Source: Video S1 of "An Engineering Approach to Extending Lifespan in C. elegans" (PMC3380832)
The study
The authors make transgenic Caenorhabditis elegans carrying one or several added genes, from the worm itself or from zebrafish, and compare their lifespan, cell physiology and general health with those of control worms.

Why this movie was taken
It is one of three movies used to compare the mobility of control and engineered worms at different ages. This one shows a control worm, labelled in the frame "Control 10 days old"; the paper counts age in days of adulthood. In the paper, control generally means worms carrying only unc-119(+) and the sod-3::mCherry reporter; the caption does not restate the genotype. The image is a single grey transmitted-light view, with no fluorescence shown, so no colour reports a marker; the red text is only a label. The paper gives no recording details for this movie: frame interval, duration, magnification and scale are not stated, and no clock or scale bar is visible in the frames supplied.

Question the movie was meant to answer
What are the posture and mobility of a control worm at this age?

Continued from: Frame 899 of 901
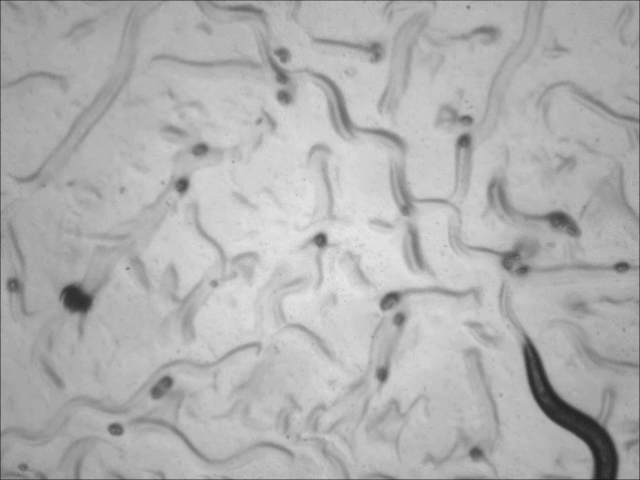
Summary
Alternating contraction of the worm's body-wall muscles bends it, and the agar turns tailward-travelling bends into thrust. In other work, cholinergic and GABAergic motor neurons shape these bends, and stretch feedback relays them. The movie shows their output, not the neurons themselves.

Times can only be given as frames. From frames 1 to 469 the worm crawls forward at about one five-hundredth of a body length per frame, reversing its neck bend about every 100 frames. The nose meets an oval body around frame 170 and passes without backing. From about frame 470 the whole body accelerates, peaking near frame 510 at over three times that pace while the rhythm briefly doubles. It then falls to a near-pause at about frames 545–585, with the nose tip still probing, and the trunk nearly stops again at about frames 655–690. It picks up before frame 721, and the head leaves the view by about frame 745. A last near-pause comes at about frames 820–845, and the visible trunk straightens; the worm is still advancing at frame 899. Its tail covers roughly 1.6 body lengths along the groove.

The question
The movie answers this partly. At day 10 of adulthood this control worm holds a smooth, alternating S-shaped posture (frames 1, 299, 501 and 721) and moves forward by itself, without visible reversal or paralysis. Its head bends are relayed to the trunk (frames 469–501 and 721–801), so neuromuscular coordination is retained. Grip is imperfect: the body advances by about half to nine-tenths of the distance the bends travel along it. Mobility is uneven, with one burst and three brief near-pauses. Without a frame interval or scale, absolute speed cannot be measured. In the paper's companion movie, a day-18 control advances only about one-seventh of a body length over the same number of frames, mostly after frame 550; this fits an age difference, but it is one worm each and the recording rates are not stated. In other work, maximum crawling velocity falls with age (PMC4656132). One worm cannot represent all controls. After the head leaves view, only rear posture and trunk and tail advance can be judged.

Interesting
First, the worm sprints and then nearly stops without losing its wave (frames 470–585). This could mean fluctuating forward drive, for example from AVB. The sprint also coincides with the rear half of the trunk pushing an oval against its neighbours, and stimulating posterior touch neurons makes worms speed up (PMC8827482). I am sure of the speed change but unsure of its cause; pushing the oval could equally be a consequence. Timed tracking with AVB and PLM calcium imaging, with and without obstacles, would test it.

Second, the nose meets an oval body around frame 170 and the worm passes without backing. The contact may have been too weak, or touch response may be reduced. Confidence in a sensory deficit is low. Calibrated nose touch in young and old worms, with ASH and FLP imaging, would separate these.

Third, ovals roughly one-twentieth of a body length lie on the plate. The one the nose touched stays in place until about frame 409; the trunk then pushes it over half a body width into its neighbours, mostly by frame 513. Their relative size suits eggs, yet self-fertile hermaphrodites usually exhaust their sperm before day 10, so they could be unfertilised oocytes or another worm's eggs. I am unsure of their identity. Checking for eggshells and hatching, and isolating single worms, would resolve it.

